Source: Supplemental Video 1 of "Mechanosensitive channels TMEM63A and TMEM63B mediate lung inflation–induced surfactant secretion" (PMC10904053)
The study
The authors ask how alveolar cells sense stretch of the lung and how this relates to calcium signals and to release of ATP and surfactant. They use mouse lungs removed whole, with the trachea tied to a catheter connected to a ventilator, as well as isolated cells and knockout mice.

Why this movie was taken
It belongs to a set comparing calcium signals in different lung cell types before and after mechanical ventilation. The printed label says AT2 cells (alveolar type 2 cells, which make and secrete surfactant), pre-ventilation, played at 5x speed. SPC-Cre drives a tdTomato-GCaMP6f fusion relatively specifically in AT2 cells. Only the green GCaMP6f channel is shown; it gets brighter when calcium rises. Single panel, fluorescence imaging of an ex vivo lung on an inverted microscope. No knockout of the studied genes or drug is indicated. Frame interval, clock and scale bar are not given.

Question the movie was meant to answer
What does the calcium signal in AT2 cells look like over time in a lung that has not yet been ventilated?

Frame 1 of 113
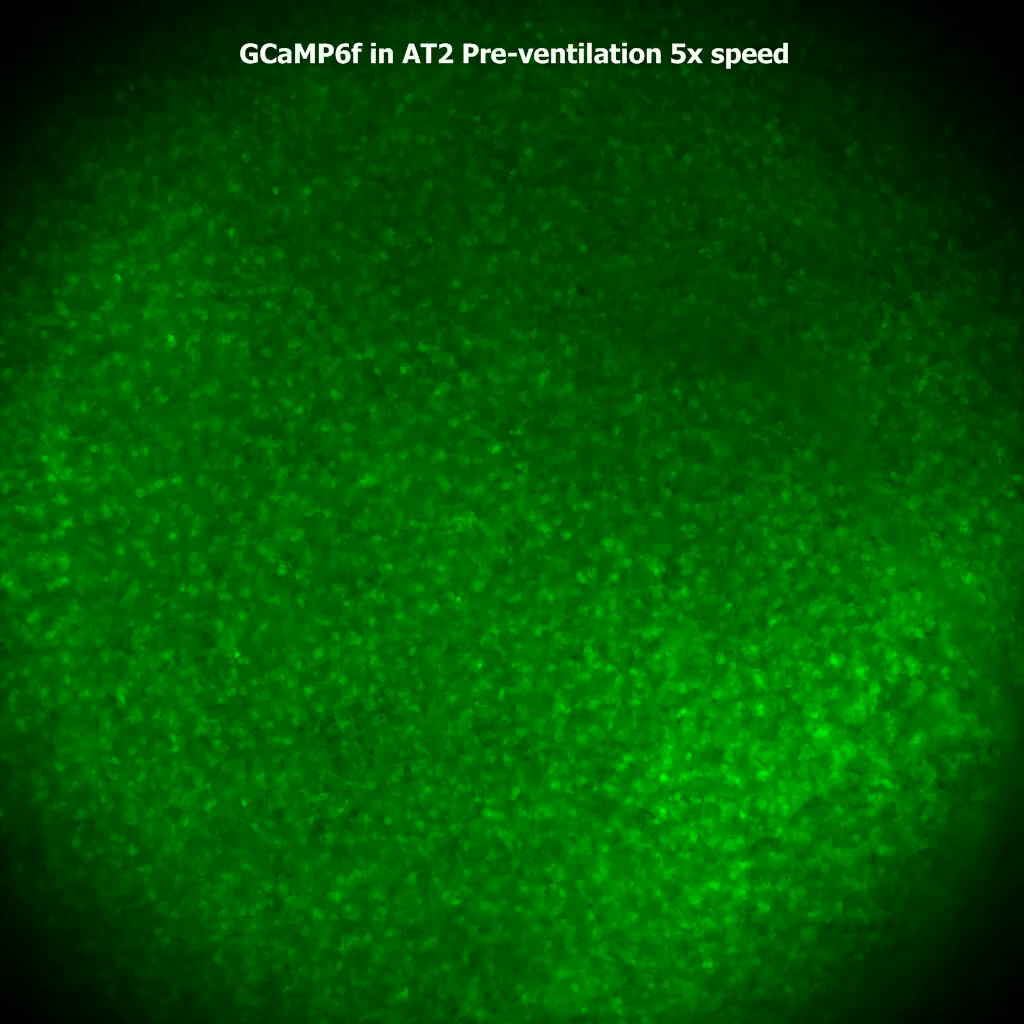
The alveolar type 2 cells of this excised lung are compact secretory cells set into the walls of the air sacs, among the very thin type 1 cells that cover most of the gas-exchange surface and lie close to the capillaries. They store surfactant in lamellar bodies and release it to keep alveoli from collapsing. In earlier work, a deep breath or stretch raises their cytosolic calcium, and ATP acting on P2Y2 receptors also raises it; calcium, together with protein kinase C, then promotes lamellar body fusion with the apical membrane. Which cell senses the stretch first is less settled, so this unventilated recording supplies the baseline for type 2 cells.

At this moment the GCaMP6f signal comes from a dense population of small, rounded spots, many probably single type 2 cells, over haze from cells deeper in the tissue. Their brightness is graded, with no cell or cluster standing far above its neighbours, which fits mostly resting calcium. One broad region is brighter, but reporter level, tissue contact with the optics or uneven illumination could explain that as well as higher calcium. A single frame cannot separate steady from oscillating cells; spontaneous activity would appear as individual spots brightening and fading.

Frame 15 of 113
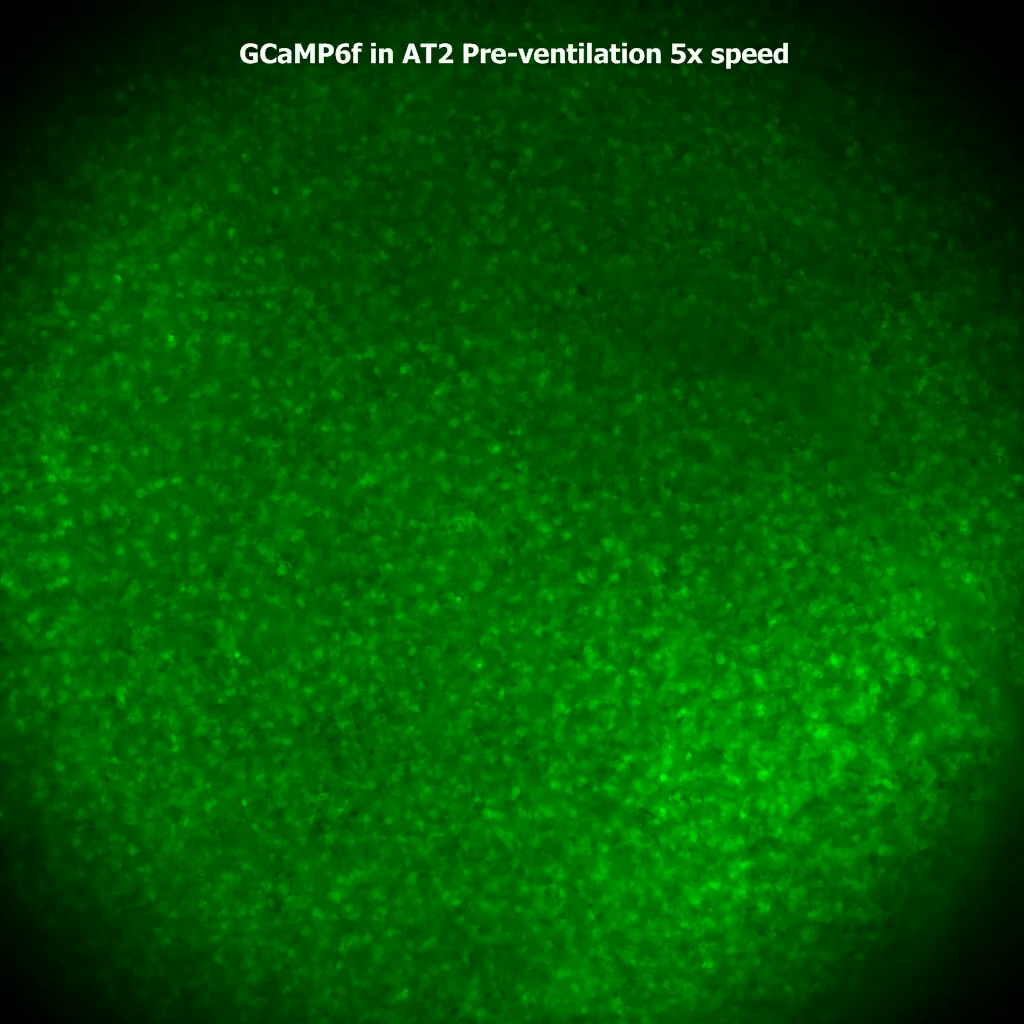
The type 2 cells are holding their calcium almost steady: across this interval the same spots stay bright and the same ones stay dim, no wave passes between neighbours, and the field as a whole stays within half a percent of its starting brightness. One spot in the dimmer part of the lung, probably a single cell, is a modest exception. Its GCaMP6f signal climbs gradually until it stands nearly twice as far above its surroundings as at the start, while the spots around it do not change. That fits a slow, cell-confined calcium rise, though at this size it is not secure.

For the rest, steadiness is what would be expected if pumps returning calcium to the endoplasmic reticulum and out of the cell are balancing a small leak, with too little stretch or extracellular ATP to open release channels; that mechanism is inferred. In other work, resting ATP in the alveolar fluid is estimated at low nanomolar levels, well below what P2Y2 needs [PMC3792447]. The brighter region keeps its cell-by-cell pattern, which favours a fixed cause such as reporter level or optical contact over a passing calcium rise, although sustained higher calcium there is not excluded. Small or very brief signals in single cells could still be lost in the haze from deeper tissue.

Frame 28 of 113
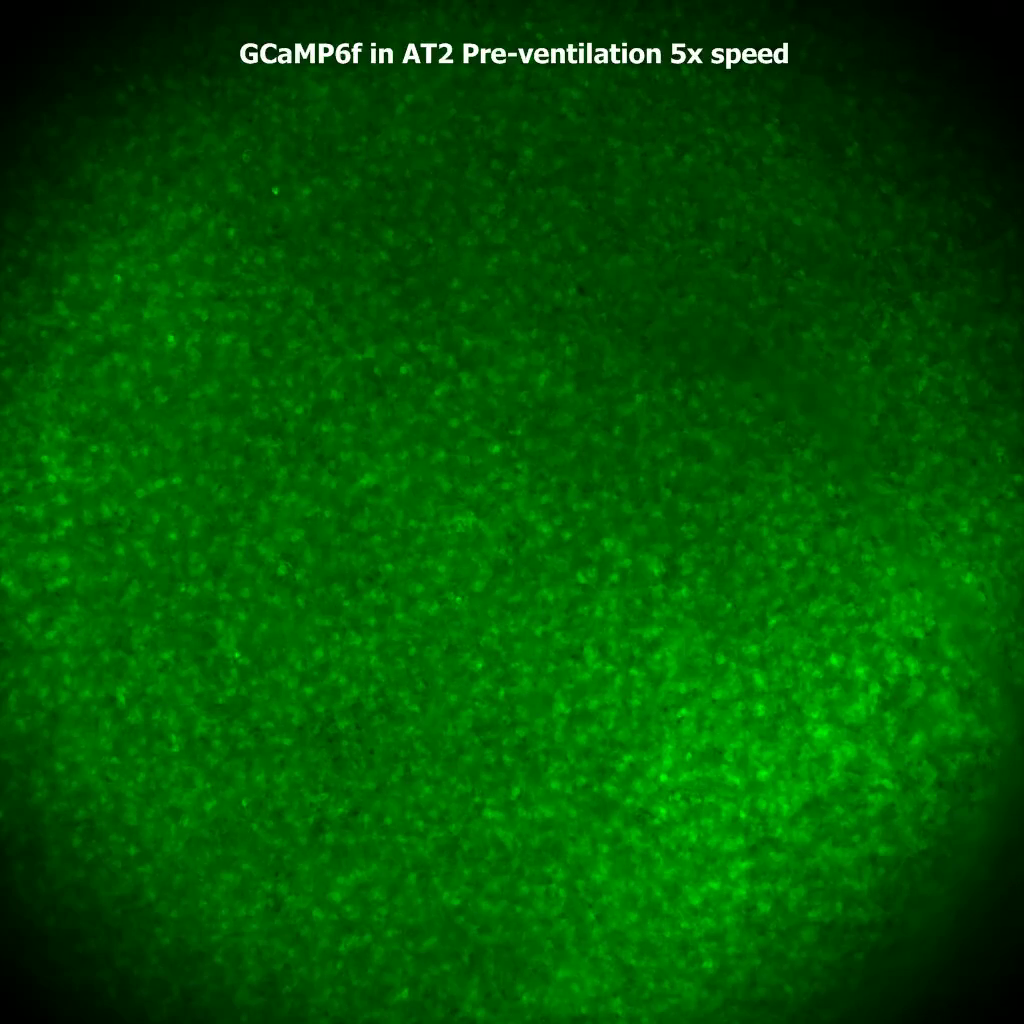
A single spot, probably one type 2 cell, now breaks the quiet: in a dimmer part of the lung, a cell that was already faintly visible roughly doubles its GCaMP6f signal above its surroundings. After a small first step it switches on abruptly about midway through the interval, keeps climbing and is still bright at the end, so this looks like a sustained calcium rise rather than a momentary flicker. The neighbouring spots do not follow, and the population, including the brighter region, keeps its earlier pattern. Two other cells change more gently: the slow riser seen before passes its peak and starts to fall, and one at the margin of the brighter region reaches a modest plateau.

The abrupt, isolated rise could come from spontaneous IP3-driven release of stored calcium, perhaps kept up by calcium entry, or from membrane damage in one cell. A small step before a large one would fit local release growing until it triggers cell-wide release, but that is a guess. The lack of spread argues against enough ATP release or gap-junction signalling to recruit neighbours here. Because the cell was in place beforehand, a bright particle drifting into view is unlikely; a later decay in place would strengthen the case for a calcium transient.

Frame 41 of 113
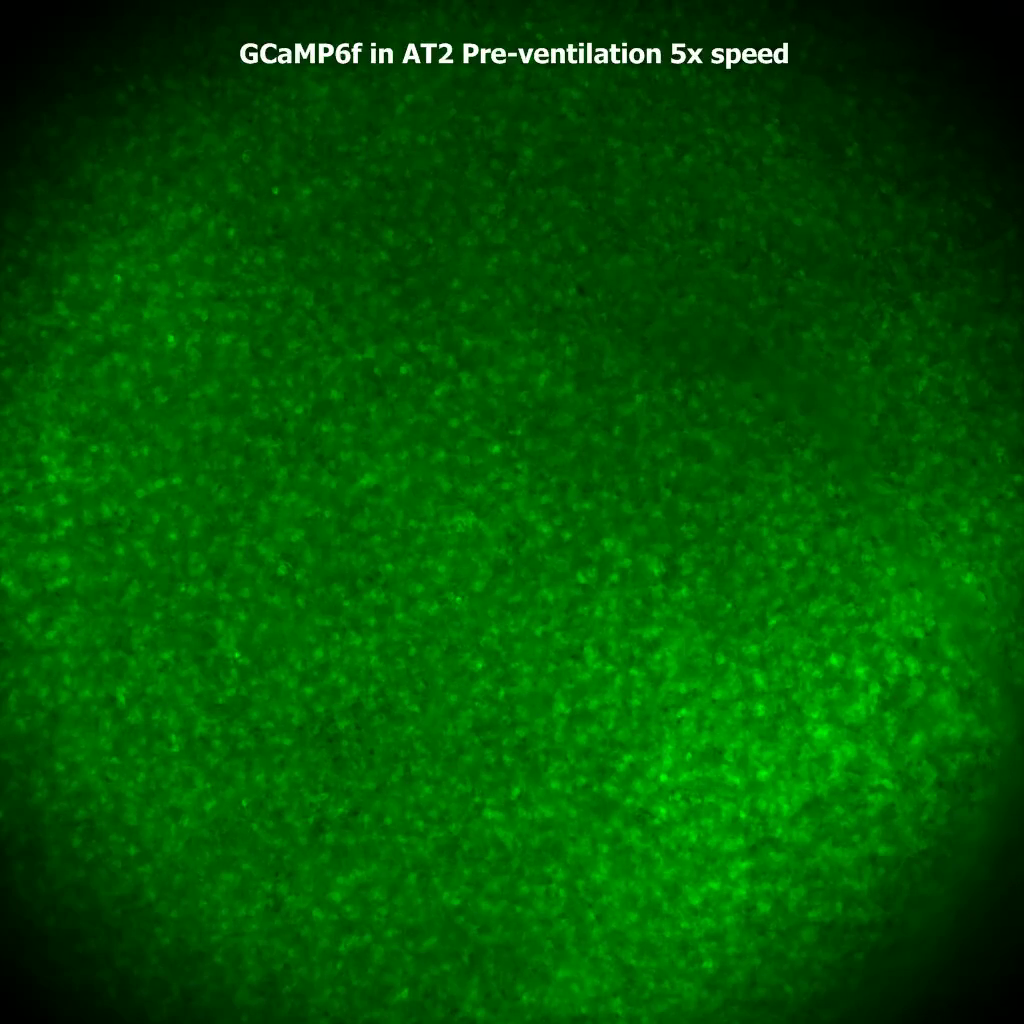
The type 2 cell that lit up earlier now brings its calcium down: its GCaMP6f signal holds near its peak at first, then falls in the same place, losing about 60% of the rise by the end of the interval. An abrupt rise and slower fall in one fixed spot is what a calcium transient in one cell would give, and is hard to explain by a particle drifting through or by bleaching. The cell is probably pumping calcium back into the endoplasmic reticulum and out across its plasma membrane. Partial recovery also makes lasting membrane damage less likely.

None of the neighbours has responded, even with this delay, so there is still no sign of a signal passing between cells. The weaker riser in the dimmer part is settling, and the modest one at the margin of the brighter region is only starting to decline. The rest of the population keeps its cell-by-cell pattern, with no clear new transient. So far the unventilated type 2 cells look mostly quiet, with rare events that each stay within one cell.

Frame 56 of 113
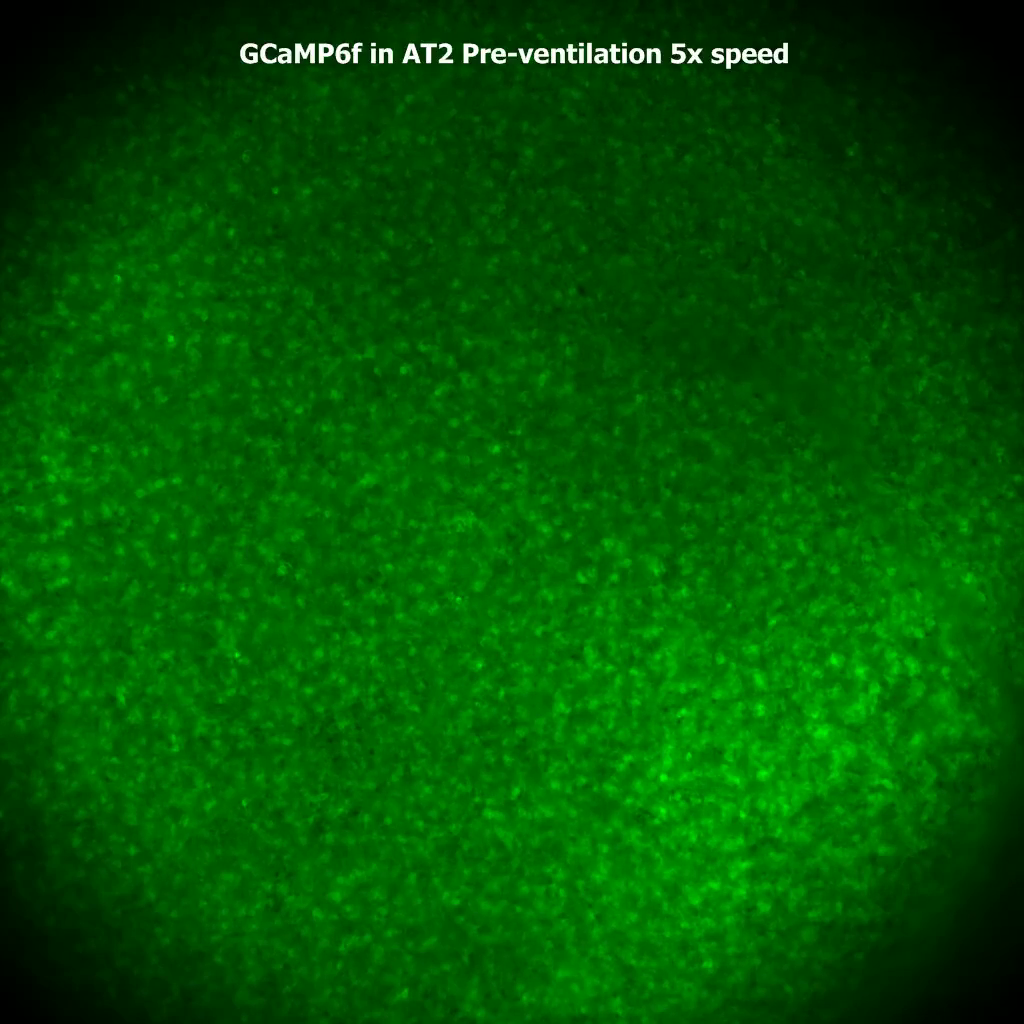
A second type 2 cell begins a calcium rise while most of the population stays at baseline. At the edge of the dimmer part of the lung, far from the first active cell, a spot that had been faint and steady gains about half again in GCaMP6f signal over its surroundings midway through the interval and then holds there. One spot within the brighter region also brightens modestly late on. Around both, the cell-by-cell pattern is unchanged and no wave appears. The first active cell has returned close to its starting level without a second rise, so there is no evidence that it began repeated oscillations or recruited its neighbours.

The new rises are probably separate spontaneous releases of stored calcium, since the active cells lie far apart and the tissue between them is silent. In perfused rat lungs, inflation has been reported to increase type 2 cell calcium oscillations through signals arriving from type 1 cells, and in live mouse lungs a 15-second hyperinflation sets off such oscillations [PMC9529882]. The sparse activity here would fit that input being largely absent without ventilation, although this movie does not show type 1 cells or measure ATP. GCaMP6f also responds weakly to small changes near resting calcium, so stable brightness rules out large, lasting rises in many visible cells better than it rules out faint local signals.

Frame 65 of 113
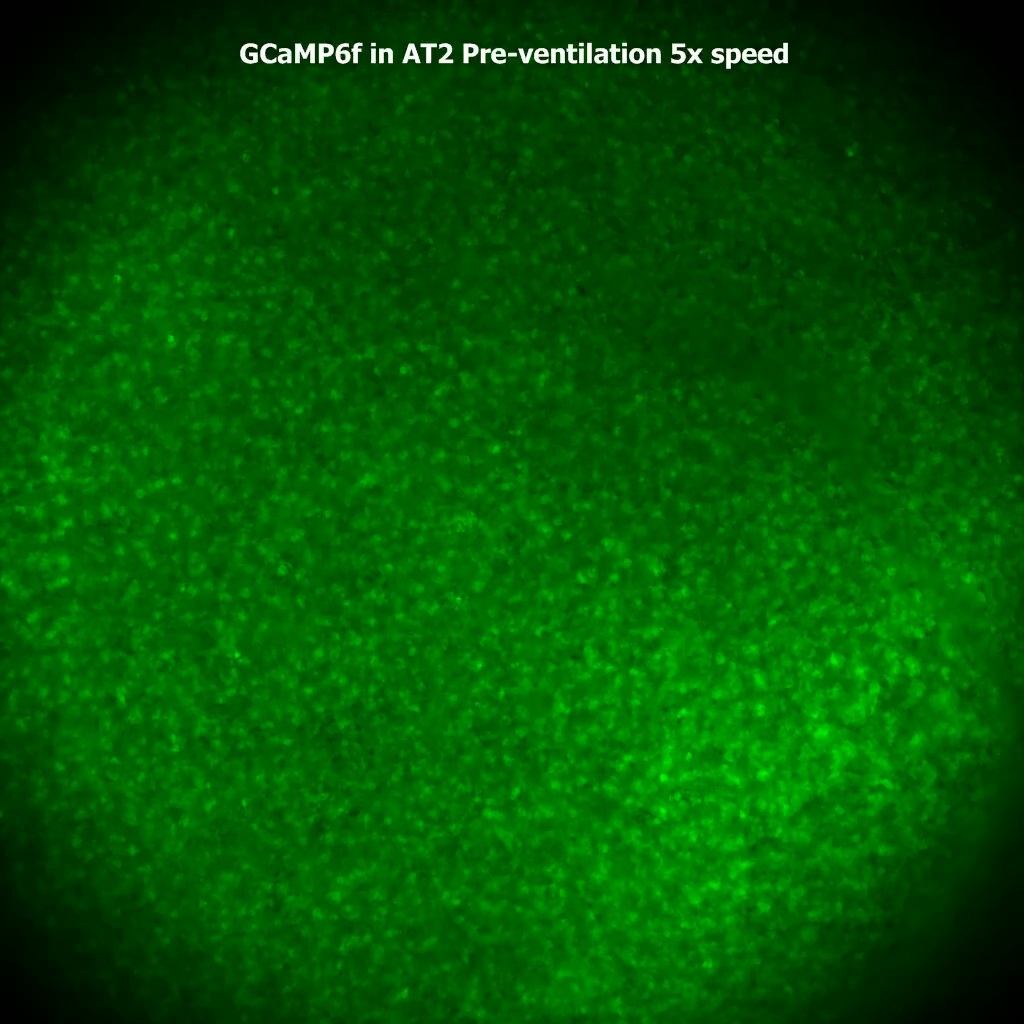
The second active type 2 cell, at the edge of the dimmer part of the lung, now goes from a small calcium rise to a large one. Its GCaMP6f signal holds at the raised level, creeps up, and then jumps at the very end of the interval to well over twice its original height above the surroundings. This is comparable in size to the first cell's event and far beyond the fluctuations of other cells. The tissue hardly moves and the nearby spots do not brighten, so a focus shift is a poor explanation.

A slow climb that ends in a jump suggests local release of stored calcium that built up until calcium itself opened more release channels, a regenerative step known from IP3 receptors in other cells; the mechanism is a guess here. The modest rise in the brighter region is fading over the same period, and elsewhere the cell-by-cell pattern is unchanged, with no wave or shared flash. Activity is therefore rare, unsynchronised and confined to single cells. This strengthens the view that these unventilated cells receive little shared drive, such as a release of ATP large enough to excite a group of cells, although neither ATP nor surfactant secretion is measured here.

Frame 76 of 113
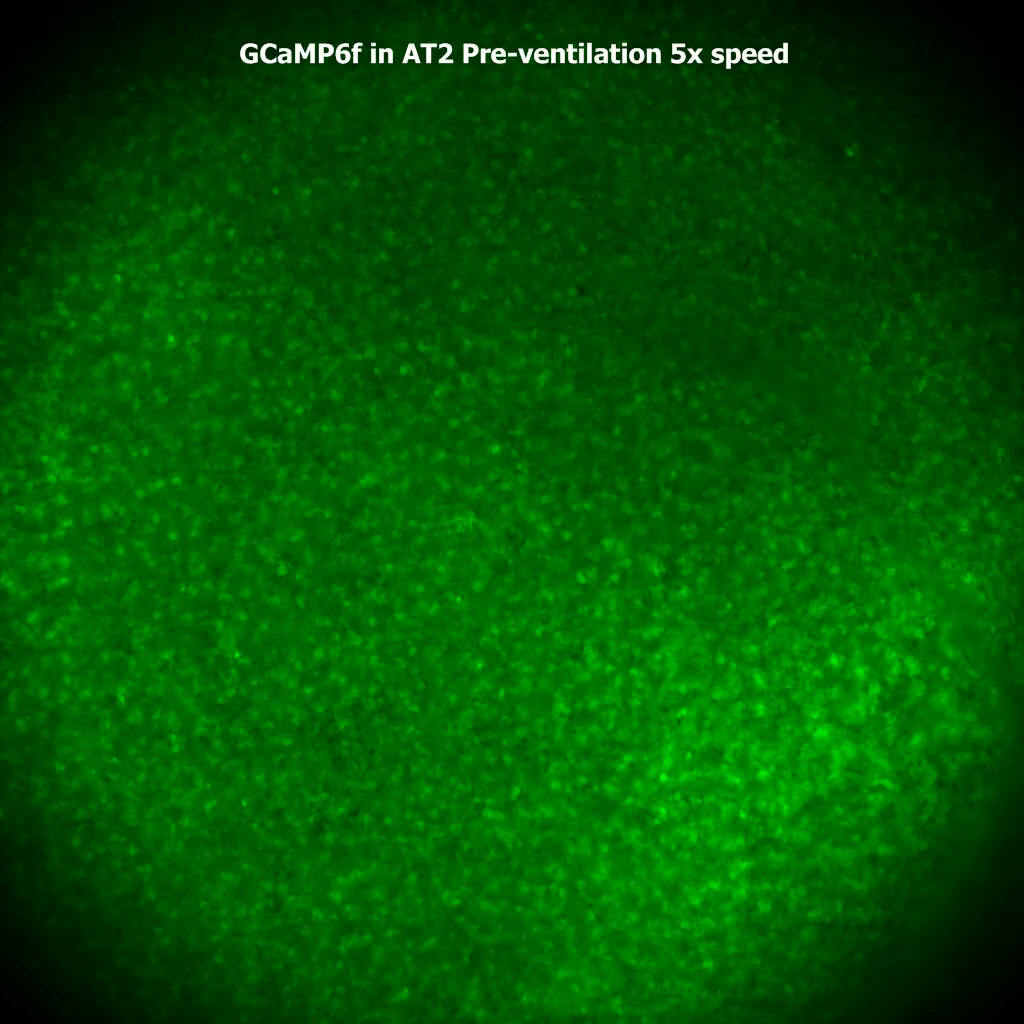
The second active type 2 cell, at the edge of the dimmer part of the lung, keeps its calcium high. Its GCaMP6f signal edges up to a peak around the middle of the interval and has barely fallen by the end, so this is a sustained plateau rather than a spike. Calcium entry from outside or continued release from stores is probably balancing the pumps for the moment. Its neighbours still do not respond, and the other cells, in the dim and the brighter regions alike, keep their relative brightness.

The wider quiet also says something about the health of the tissue. In cells that run short of energy, calcium pumps fail and cytosolic calcium climbs and stays high; no such rise spreads through the field here. One cell holding high calcium could be failing in this way, and only a return toward baseline would argue against it. The other cells are probably still able to hold calcium down, although a fluorescence baseline alone does not prove viability.

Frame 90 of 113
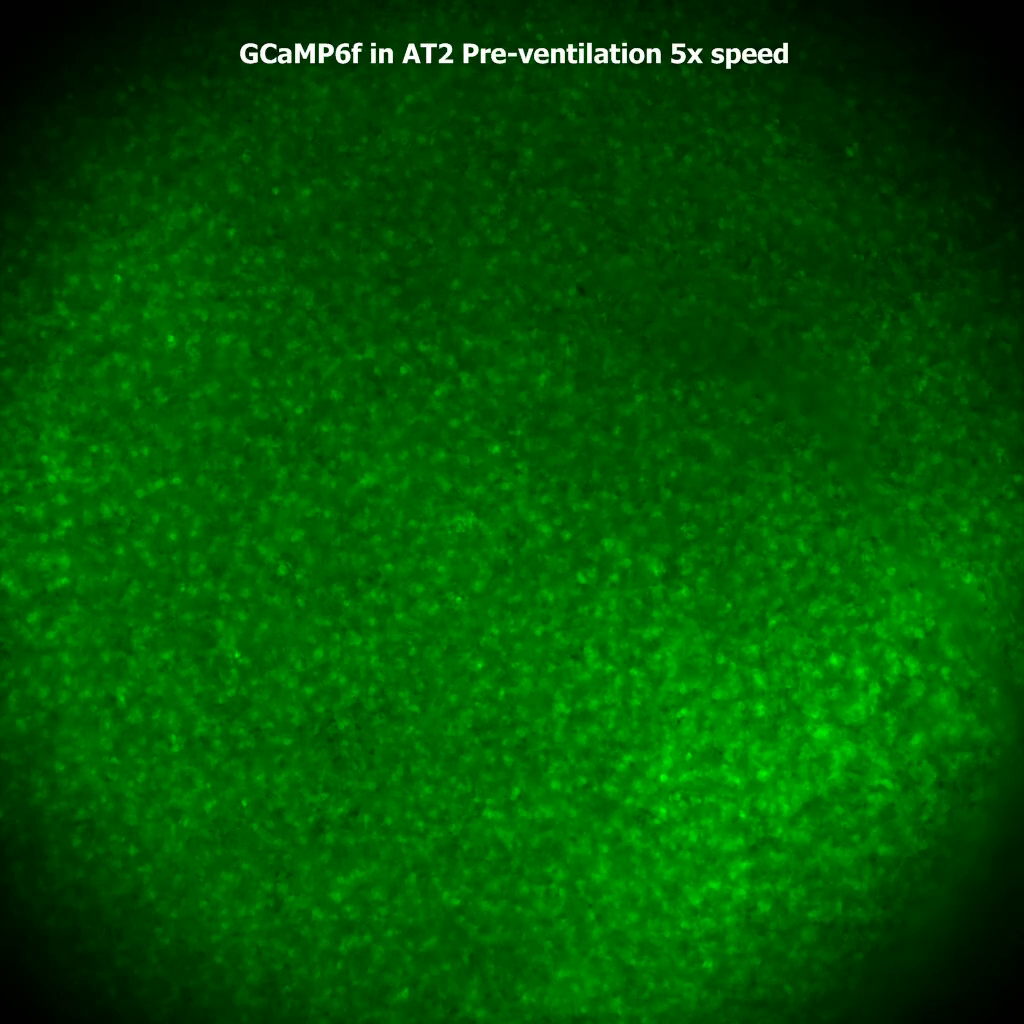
The second active type 2 cell now clears its calcium: its GCaMP6f signal, at the edge of the dimmer part of the lung, stays high briefly and then falls in place, so that about half of the rise is gone by the end of the interval. The nearby cells hold steady throughout. An abrupt rise, a plateau and a slow fall repeat the course seen in the first cell, which makes a fixed speck unlikely and a calcium transient the best reading for both. The recovery also argues that this cell was not simply losing control of its calcium; it is probably pumping calcium back into the endoplasmic reticulum and out of the cell.

Elsewhere the GCaMP6f pattern is essentially unchanged from cell to cell, with no wave or shared rise, even in the brighter region. That such a large rise passes without a response nearby suggests that resting type 2 cells are weakly coupled, directly or through type 1 cells, or that too little IP3 or ATP leaves the active cell. In inflamed mouse lungs, connexin 43 gap junctions have been reported to carry calcium signals into type 2 cells [PMC9529882], so the silence here need not hold in every state of the lung. Whether any surfactant is released cannot be judged from calcium alone.

